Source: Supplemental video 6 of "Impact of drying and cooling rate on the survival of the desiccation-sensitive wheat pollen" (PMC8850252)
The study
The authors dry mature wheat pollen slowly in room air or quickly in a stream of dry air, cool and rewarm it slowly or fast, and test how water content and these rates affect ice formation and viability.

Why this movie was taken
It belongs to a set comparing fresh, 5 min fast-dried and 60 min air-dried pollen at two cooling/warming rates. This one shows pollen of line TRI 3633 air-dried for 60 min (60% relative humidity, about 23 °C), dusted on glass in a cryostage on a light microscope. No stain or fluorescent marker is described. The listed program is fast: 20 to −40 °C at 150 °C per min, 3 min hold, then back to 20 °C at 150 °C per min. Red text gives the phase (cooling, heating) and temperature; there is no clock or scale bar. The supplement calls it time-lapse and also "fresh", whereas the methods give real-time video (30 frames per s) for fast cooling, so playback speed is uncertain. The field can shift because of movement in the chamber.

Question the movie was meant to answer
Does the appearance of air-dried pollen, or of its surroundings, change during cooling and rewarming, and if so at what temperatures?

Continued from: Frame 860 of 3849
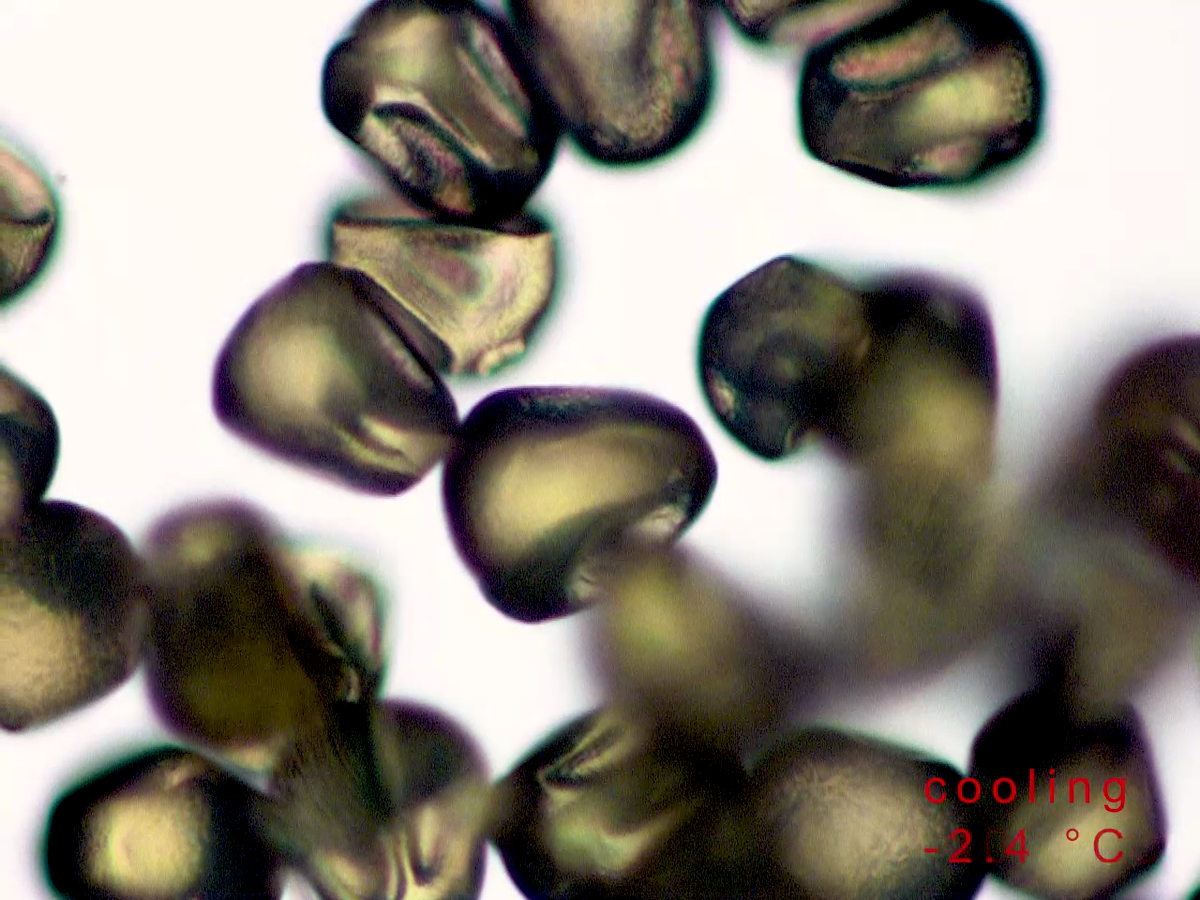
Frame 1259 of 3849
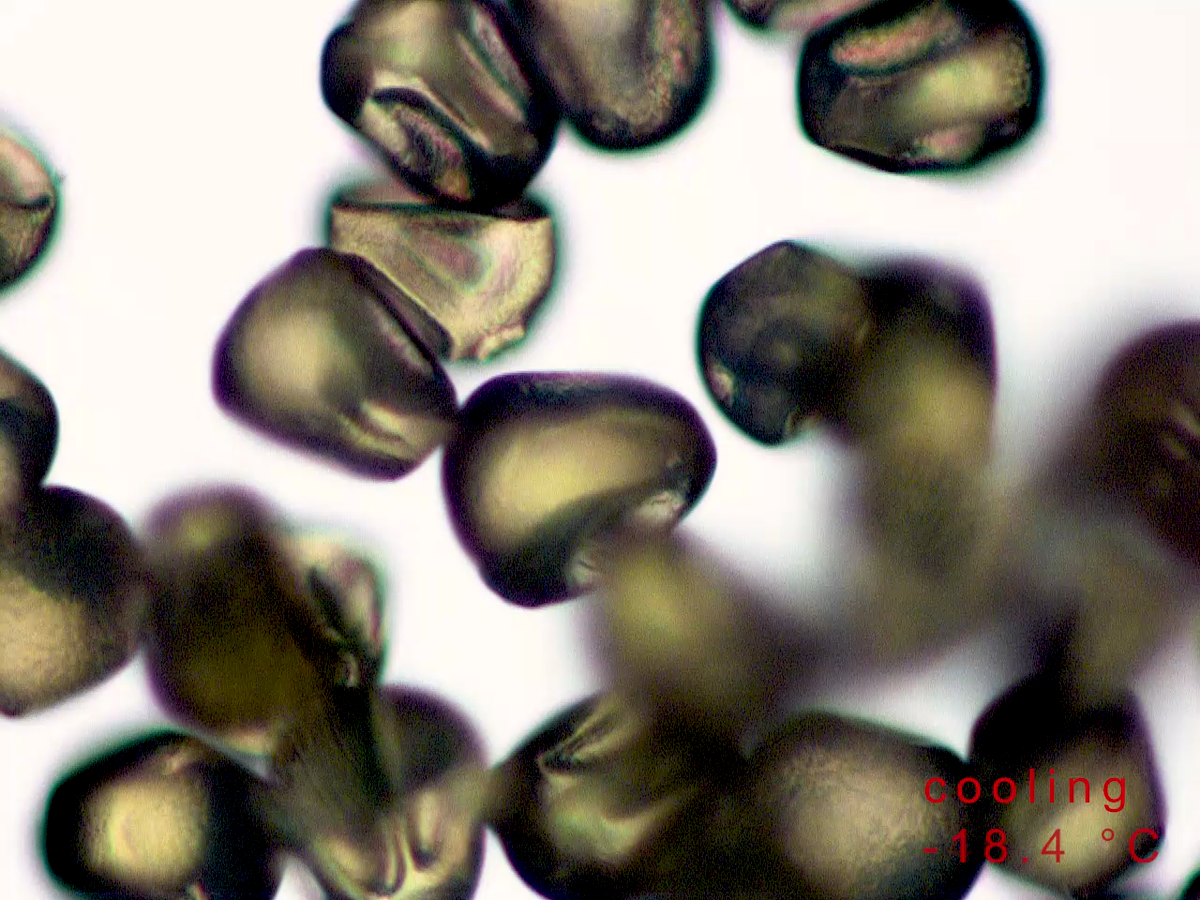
The pollen cools from −2.4 to −18.4 °C without visible freezing. The smooth, rounded grain keeps its broad bright centre throughout, and no other clearly resolved grain darkens suddenly and stays dark. Dents, folds and outlines also hold as the group drifts, so no cell visibly swells or collapses.

At −18.4 °C, ice is stable only in cells whose water activity exceeds about 0.84, roughly that of a cell equilibrated with 84% humidity. Grains drier than that have no tendency to freeze; any wetter ones must be supercooled or hold too little ice to see. This stretch cannot separate those readings. In the same paper's fast-cooling movies of fresh and flash-dried pollen, grains also stay translucent at this displayed temperature, although many of them darken later. Their freezable water was therefore supercooled, or the sample lagged behind the label, and clear air-dried grains could be in the same state here.

In either case the cytoplasm is probably becoming much more viscous, which would slow ice growth. No frost appears between the grains, which fits dry chamber air and leaves no visible external ice to seed them.

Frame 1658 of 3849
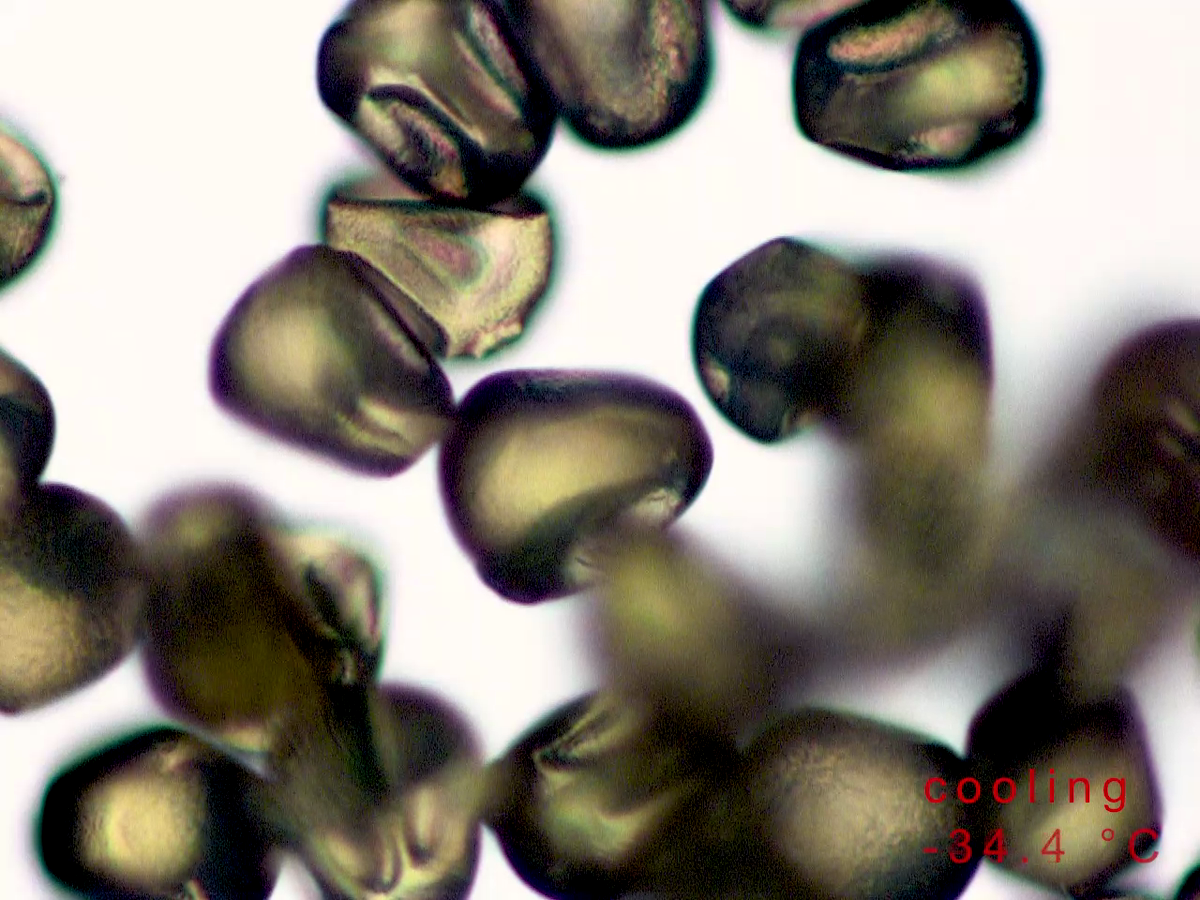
The pollen cools from −18.4 to −34.4 °C and still shows no sign of intracellular freezing. The smooth, rounded grain keeps its bright centre, no clearly resolved neighbour darkens suddenly, and dents and folds hold as the group drifts slightly. The blurred, overlapping grains are harder to judge.

Ice is now favoured in any cell whose water activity exceeds about 0.71, so more grains would qualify than at −18.4 °C. Yet the cooling leg remains a weak test: fresh grains on the same paper's fast program are still translucent at a displayed −34 °C, and they freeze only later. Such wet cells must be supercooled, or warmer than the label, so staying clear here does not yet show that air drying removed the freezable water. Concentrated solutes would lower both the melting and nucleation temperatures further. Independent calorimetry makes dryness plausible, since wheat pollen below about 0.28 g water per g dry weight gave no detectable freezing (cited in PMC11174463), but this movie does not report water content.

Some of the cytoplasm may be approaching a glass, too viscous for crystals to grow, but a glass is transparent and would not show here. Staying ice-free also does not mean staying alive: drying itself may already have damaged membranes.

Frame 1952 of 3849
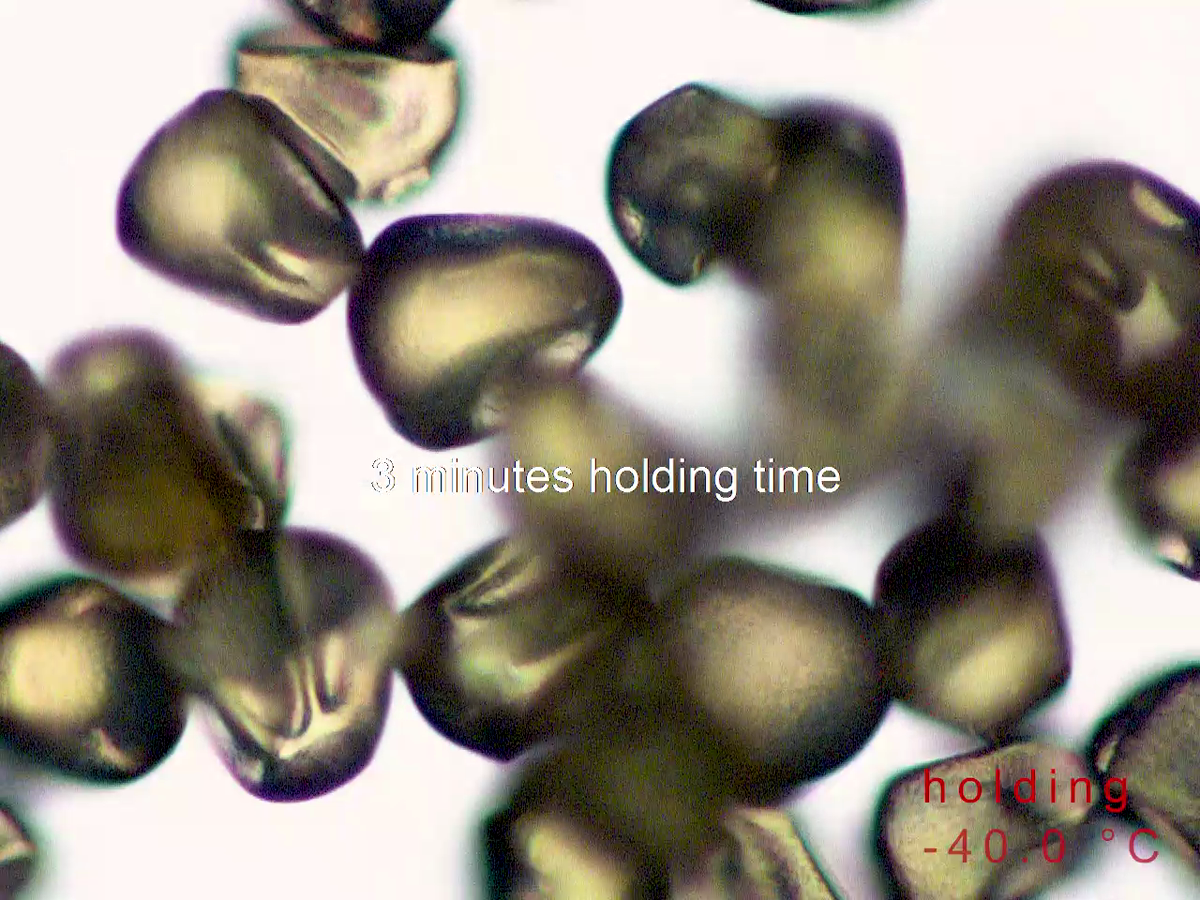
The pollen reaches −40 °C, the lowest programmed temperature, without visible freezing. During the short stretch of the hold before the caption, the smooth, rounded grain keeps its bright centre, the pale half-round grain keeps its flap, no clearly resolved cell darkens on its own, and no frost forms between the grains.

The abrupt group shift beside the hold caption is not a response. The view has cut back to slowed footage of the same grains from earlier in cooling, at about 10 to 11 °C, so the cells under the caption cannot report anything about −40 °C. The real evidence from the hold so far covers only about 150 frames, roughly 2.5 s if cooling ran at the listed rate.

That is too short to exclude freezable water. In the same paper's fast movies, flash-dried and fresh grains began to darken only about 12 and 17 s after their labels reached −40 °C, so nucleation or cooling of the sample itself takes longer than this. Ice is favoured above a water activity of about 0.68, and moderately dried cells could still be supercooled or warmer than the label.

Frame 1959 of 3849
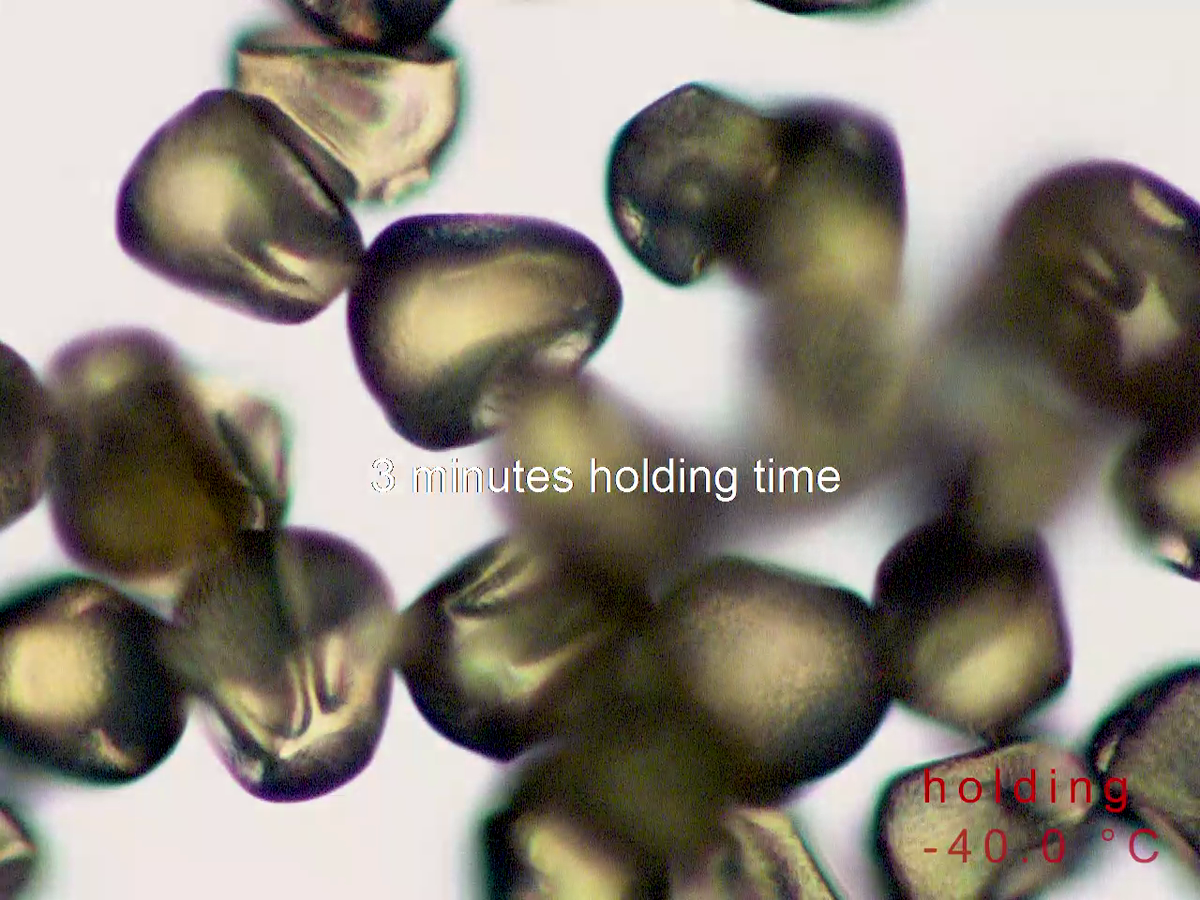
These frames carry no news of the pollen at −40 °C. The grains lie where they lay near 10 to 11 °C during cooling, because the earlier footage is being replayed in slow motion under the hold label. Their steady relative brightness, and the ridges and fine wall wrinkles of the most crumpled grain, therefore describe warm, ice-free cells and not cells tested by cold.

The slight dimming is not ice either. The empty space between grains dims with them, whereas freezing would darken individual vegetative cells against a steady surround, probably at different moments.

The last genuine view of the cold cells remains the one just before the caption, in which no grain had darkened. What the cells do during most of the hold is hidden, so supercooled water may still be waiting to nucleate.

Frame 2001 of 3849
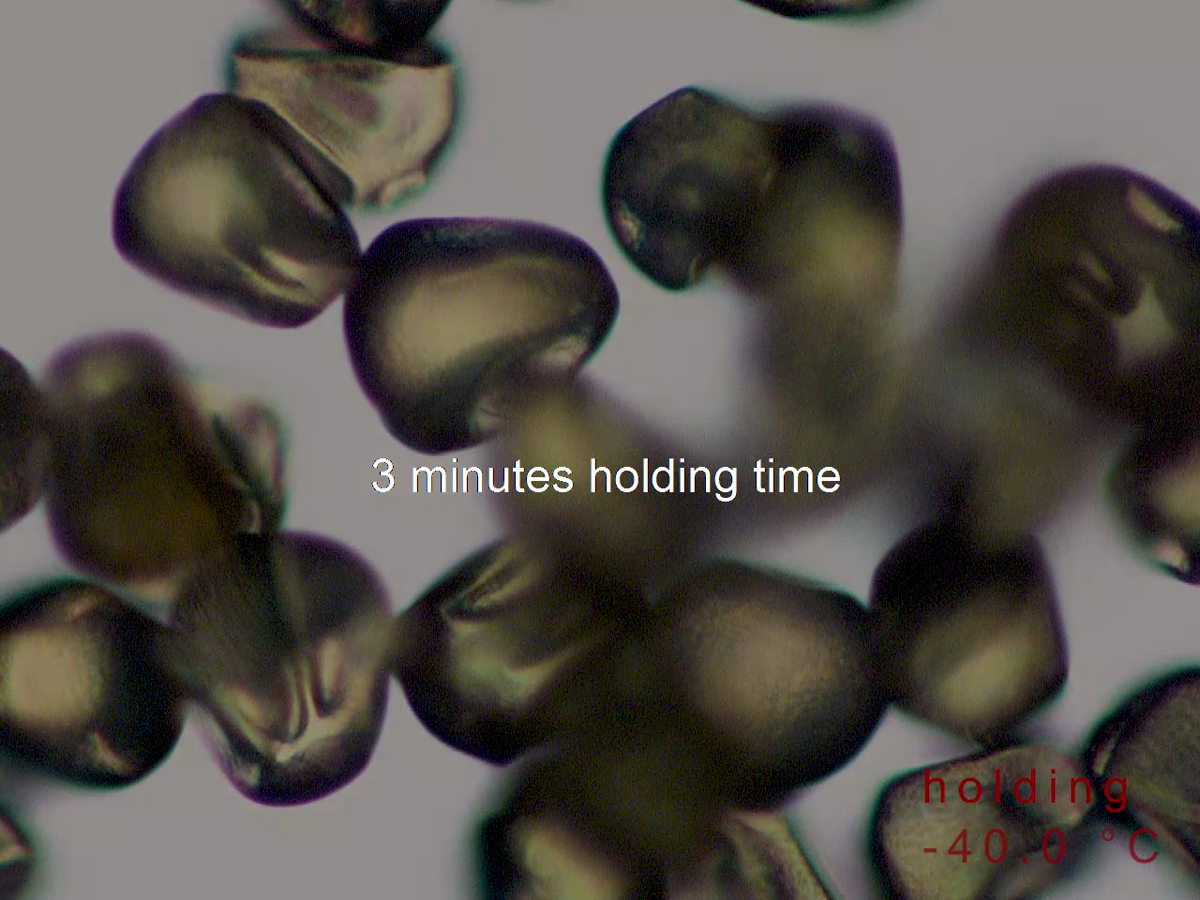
The pollen's state at −40 °C is still hidden. The superimposed temperature text darkens along with the grains and the empty space, so the dimming is a video fade, and the grains beneath it are still the slowed replay from about 10 to 11 °C. The folded grain's ridges and the smooth grain's bright centre therefore say nothing about the hold.

The test of the hold becomes a before-and-after comparison, and the "before" must be the cold grains seen before the caption. Nucleation is a chance event, so any supercooled cell could still freeze during minutes that are not shown, and a lasting darkening of single grains afterward would reveal it. Unchanged grains would favour too little freezable water, or cytoplasm too viscous for visible crystals to grow. In the viscous case, nuclei formed in the cold could still grow on rewarming, as the cytoplasm becomes more fluid.

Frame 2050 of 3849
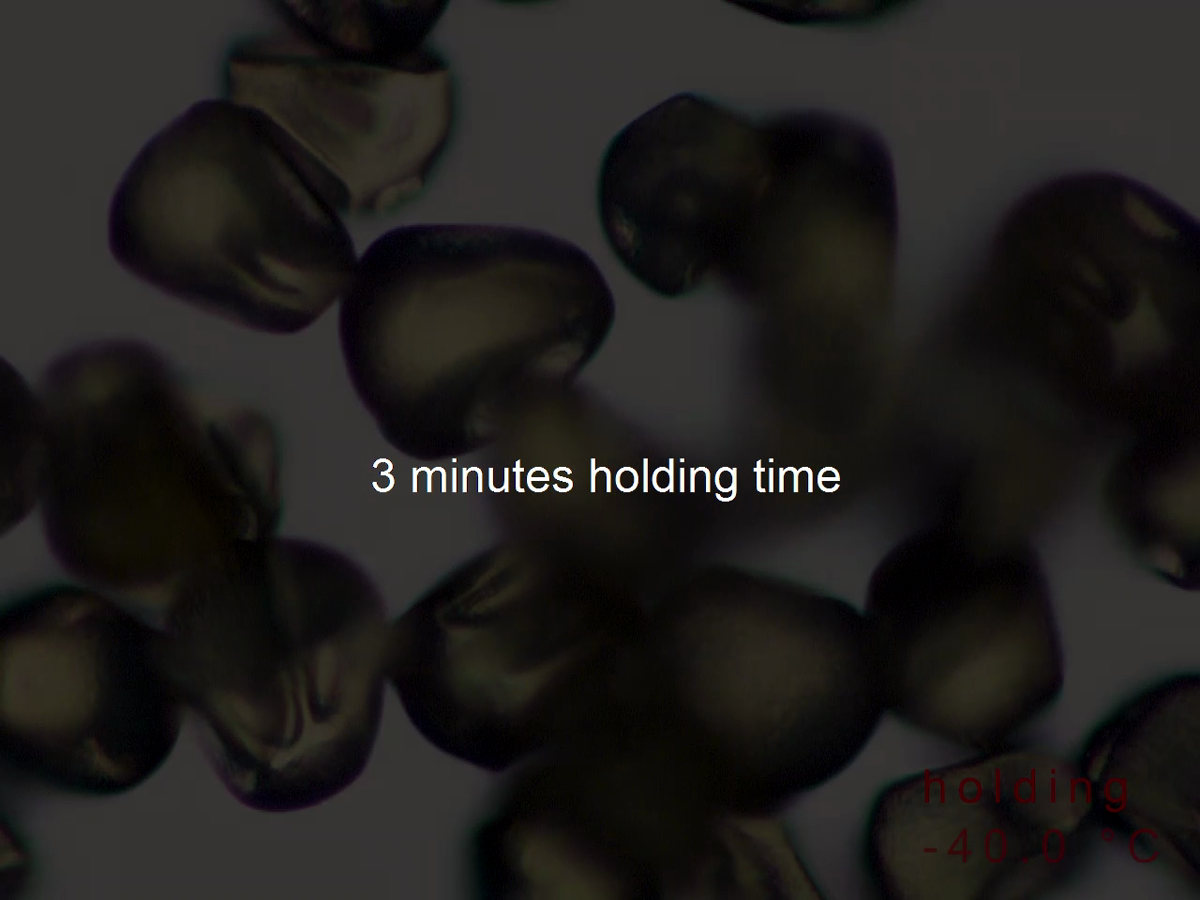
The fade deepens and shows nothing of the cold pollen, because the crumpled grain and its bright-centred neighbour are still those of the slowed replay from about 10 °C. These last frames before black are no evidence for or against late freezing.

The hidden part of the hold should change the cells' water content very little. Water's vapour pressure at −40 °C is more than a hundredfold below that at 23 °C, so even in dry chamber air the grains would probably lose almost nothing in three minutes, and their viscous cytoplasm would slow loss further. Grain shapes after the fade should therefore still reflect the hour of air drying. Lasting darkening of single grains, compared with the cold view before the caption, would then point to ice, not to further shrinkage, while survival would remain undetermined.

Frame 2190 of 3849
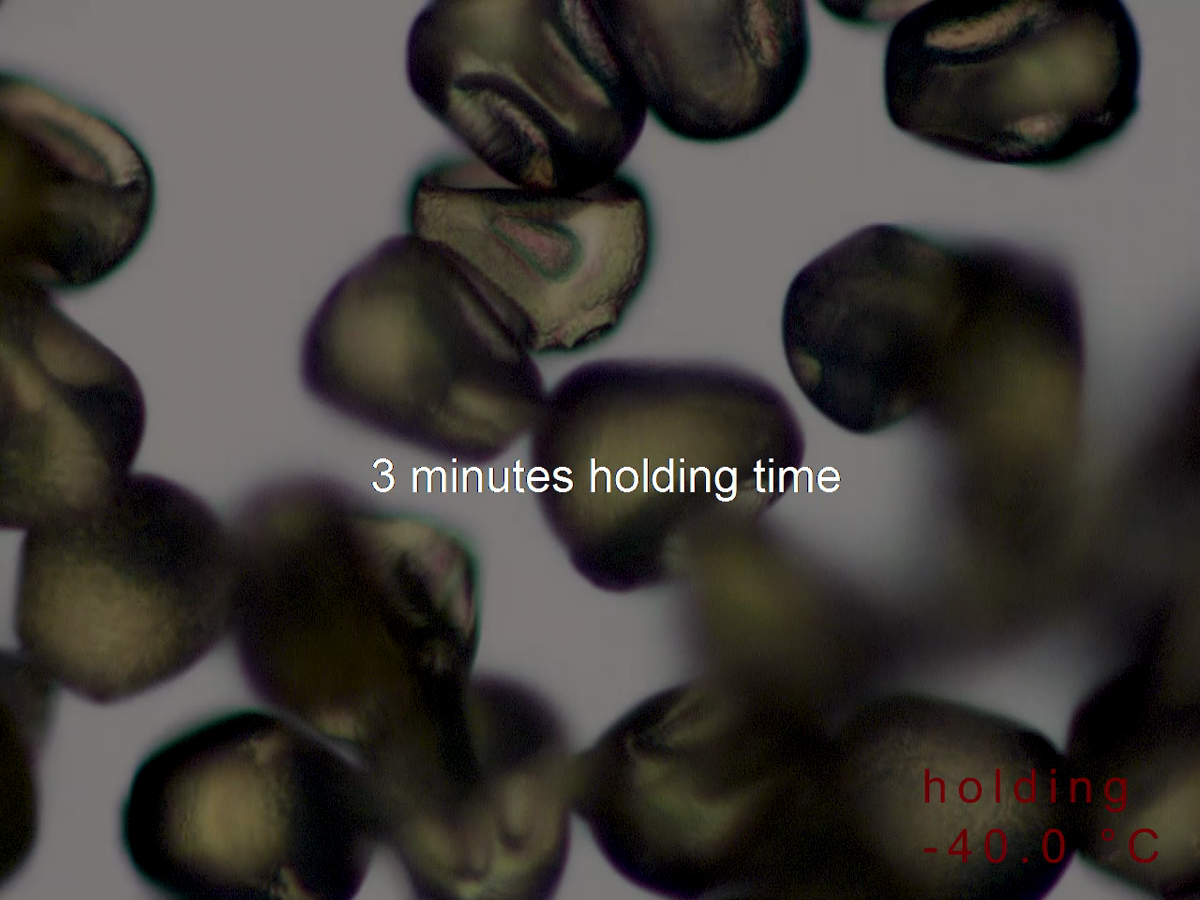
The pollen comes through the hidden part of the hold without visible freezing. As genuine footage returns, labelled −40 °C and in a shifted field, the two full grains touching below the pale half-round one keep bright centres. The angular grain beside the blurred cluster is no darker relative to the rest than in the cold view before the caption, and no frost has gathered on or between the grains.

This is the most telling comparison so far. In the same paper's fast movies, most full fresh grains and many full flash-dried ones were dark by the time the hold resumed, and the fresh grains carried small beads on their surfaces, probably frost or frozen moisture. If this cut spans most of the three minutes, air drying has probably left too little freezable water, or cytoplasm too viscous for crystals to grow, and supercooling alone becomes less likely.

A focus change limits the comparison. The crumpled grain's ridges blur without any sign of swelling, while an oval mark in the pale grain, faintly present before, sharpens. It looks too large for the pore and is probably a dent or remnant cytoplasm. Grains newly brought into view are also dented, but have no earlier baseline.

